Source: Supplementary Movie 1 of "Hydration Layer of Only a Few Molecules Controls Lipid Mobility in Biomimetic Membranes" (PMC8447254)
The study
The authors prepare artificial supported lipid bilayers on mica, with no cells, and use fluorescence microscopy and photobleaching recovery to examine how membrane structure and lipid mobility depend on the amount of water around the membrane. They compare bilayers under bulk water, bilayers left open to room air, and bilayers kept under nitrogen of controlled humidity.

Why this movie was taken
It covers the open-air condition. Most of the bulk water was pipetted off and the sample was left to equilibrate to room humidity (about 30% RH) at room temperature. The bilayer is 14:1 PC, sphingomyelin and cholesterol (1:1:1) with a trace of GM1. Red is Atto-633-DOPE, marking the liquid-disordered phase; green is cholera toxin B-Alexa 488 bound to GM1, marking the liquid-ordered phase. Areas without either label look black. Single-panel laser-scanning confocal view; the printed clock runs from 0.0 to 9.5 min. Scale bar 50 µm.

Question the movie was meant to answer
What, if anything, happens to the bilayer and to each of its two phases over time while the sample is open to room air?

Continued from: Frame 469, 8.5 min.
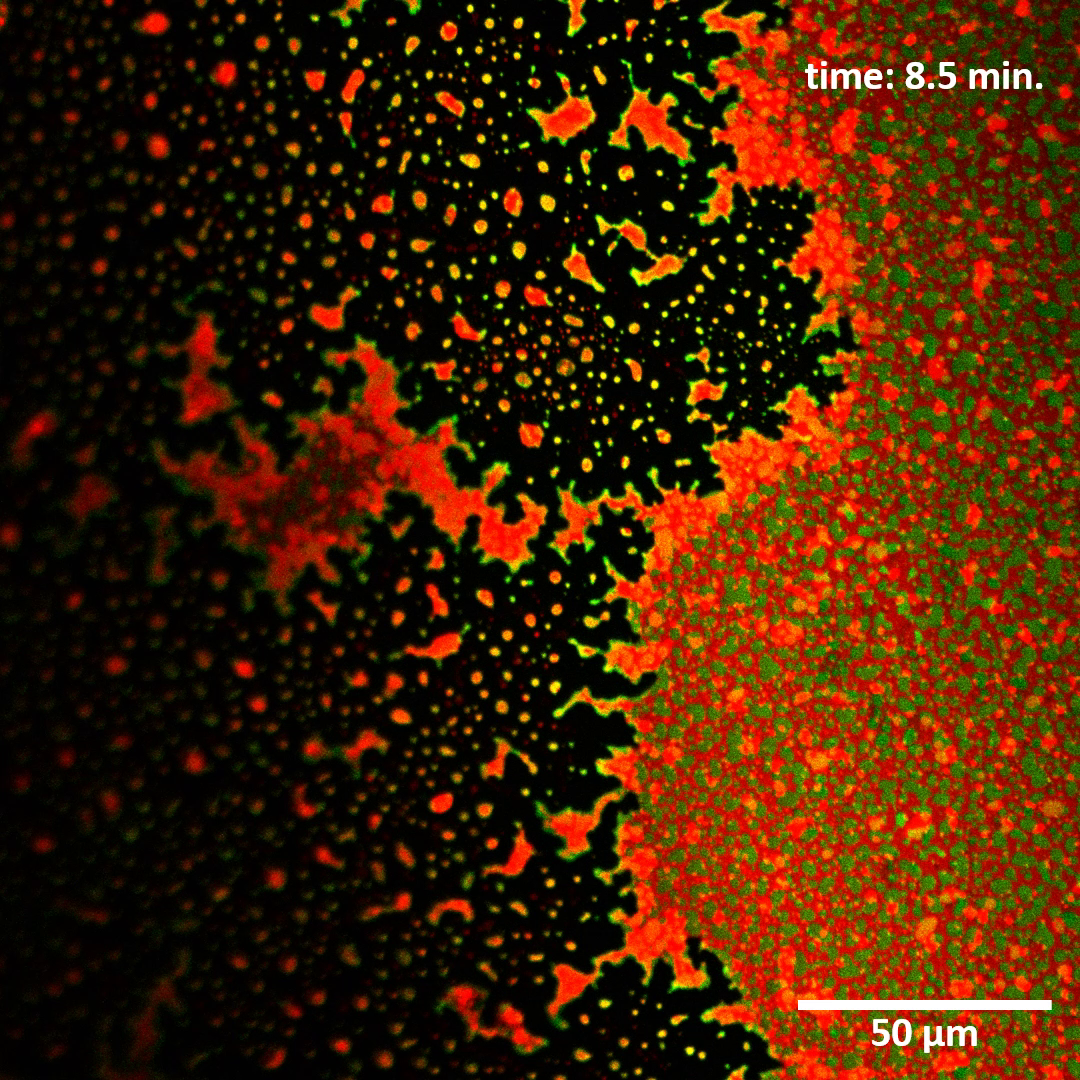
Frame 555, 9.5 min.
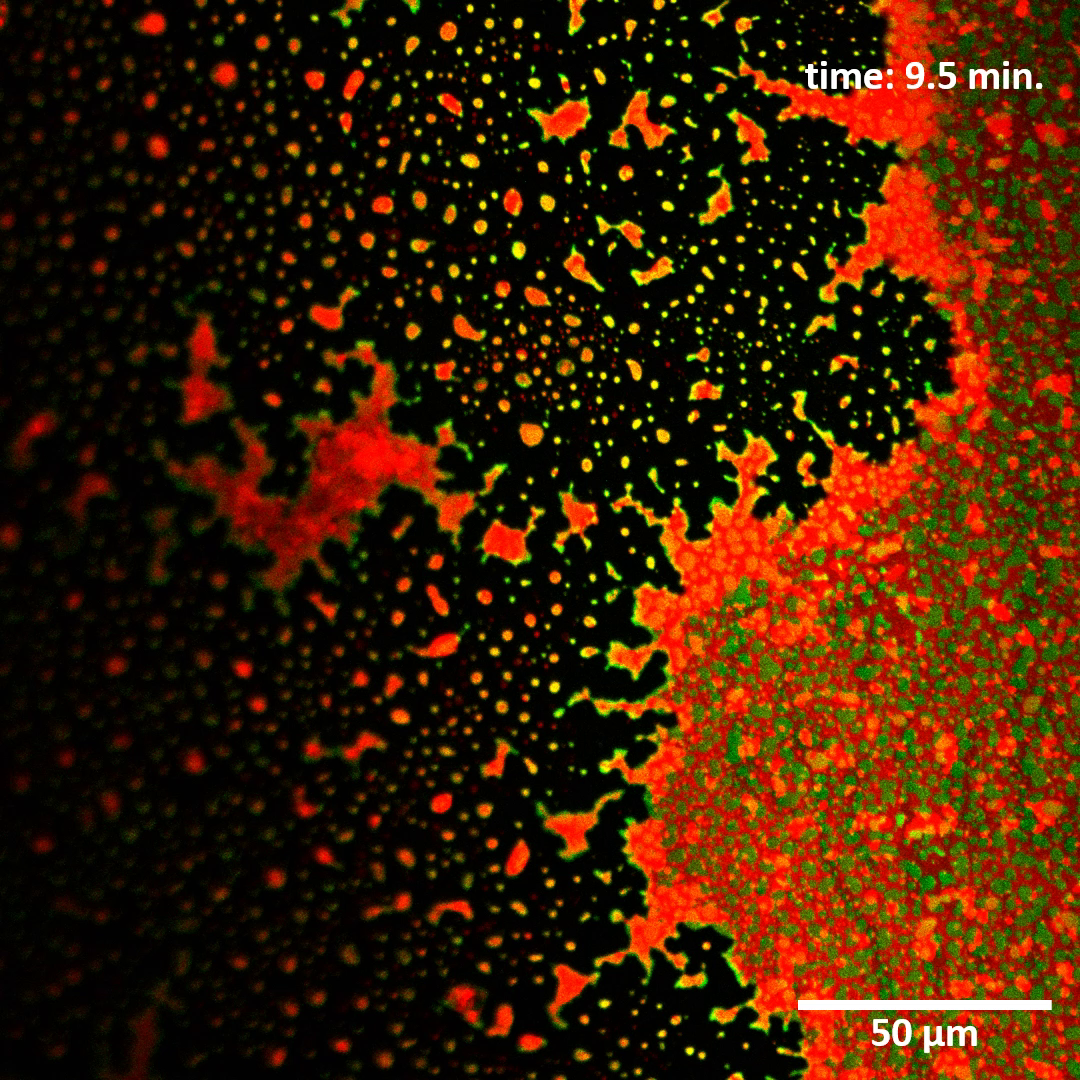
The front keeps stripping both phases, and the upper side speeds up: it advances about 20 µm in this minute, roughly 10 µm in each half, while much of the lower front gains only 2–6 µm. The water edge probably retreats unevenly, perhaps because film thickness or pinning differs. Newly crossed ground keeps only small dots and irregular fragments carrying both markers, some left as trailing tongues of the rim break up.

The Atto-633-DOPE-rich rim moves with the front, and broadens most in the corner where the two fronts meet. There, distinct ordered islands become rounded patches carrying both markers, which supports lipid piling up. Atto-633-rich bodies grow throughout the remaining membrane, not only beside the front. In the lower membrane the disordered matrix between them dims slightly, as if lipid or dye were leaving the flat sheet for these bodies. Most ordered islands away from the rim still persist.

The stranded neck splits and contracts, and its dim interior gains Atto-633-DOPE as its last ordered islands vanish. This qualifies my earlier view: small deposits look pinned, but larger remnants still flow, so drying behind the front is probably incomplete. In open air, then, neither phase survives as intact bilayer where the front passes.

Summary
The hydrophobic effect and surrounding water hold this artificial bilayer together. Tightly packed sphingomyelin-cholesterol forms ordered islands, marked by cholera toxin on GM1, within a fluid, 14:1 PC-rich matrix carrying Atto-633-DOPE. At 0.0 min it already has gaps lacking disordered lipid. Through 3.0 min, branching fingers advance through the disordered channels, leaving most ordered islands in place, while defects ahead begin to refill. Between 4.5 and 5.0 min islands behind the fronts start contracting sharply together, in old and new ground alike, and many remnants carry both markers. By 7.0 min nearly all defects ahead have sealed, so that membrane is still fluid and probably hydrated. By 9.5 min the upper front outruns the lower one, both push a thick Atto-633-DOPE-rich rim, and about two-thirds of the field holds only scattered deposits and a shrinking stranded remnant. A retreating air-water interface probably peels the bilayer and gathers its lipid, while edge tension rounds up what remains. The water itself is not seen.

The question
In open air the bilayer does not survive: it breaks up progressively, and both phases lose their planar organisation. The disordered phase goes first (0.0–3.0 min). Ordered islands initially remain, then contract into mixed deposits (from 4.5–5.0 min); later both phases are swept up together (8.5–9.5 min). Membrane ahead of the front stays phase-separated and heals, but fills with Atto-633-rich bodies. The movie clearly answers that damage spreads and that the phases respond in sequence. It answers the cause only partly: neither the water film nor local humidity is visible, no hydrated control is shown, and dark areas could hold unlabelled lipid. In other work, bilayers of nearly the same mixture dried in slow humidity steps kept their structure, even to about 0% humidity (PMC8301980), with phase separation intact (PMC11056968). Abrupt, uneven water loss is therefore a likelier culprit than low humidity itself. Lipid mobility was not measured here.

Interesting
1. Defects refill from the first minutes and seal tens of micrometres ahead of the front (by about 7.0 min). The intact matrix gains Atto-633-DOPE as this happens, so displaced disordered lipid may spread into them under lateral pressure. I am confident of the sealing, moderately of the cause. Photoactivating lipid near the front and tracking it would test this.

2. Ordered islands survive the front early but not late. At first crossing fewer than a tenth of island areas empty before 4.5 min, but about 40–60% do by 8.0–9.5 min, and islands already stranded contract in step from 4.5–5.0 min, however long they had been exposed. A shared change, such as loss of a last water film, fits this better than slow dewetting after each passage. I am confident of the timing; confidence in the cause is low. Cholera toxin cross-linking might also have held the islands early. Imaging film thickness, controlling the speed of water withdrawal, and toxin-free bilayers with another ordered-phase marker would separate these.

3. The rim brightens with Atto-633-DOPE and contains rounded patches carrying both markers, while cholera toxin outlines many remnants (7.0–9.5 min). Lipid may stack into extra layers, with GM1 or toxin gathering at exposed edges. I am fairly sure of the pattern, unsure of its structure. Atomic force microscopy would measure layer height; toxin-free bilayers with labelled GM1 would show whether edge enrichment needs toxin.

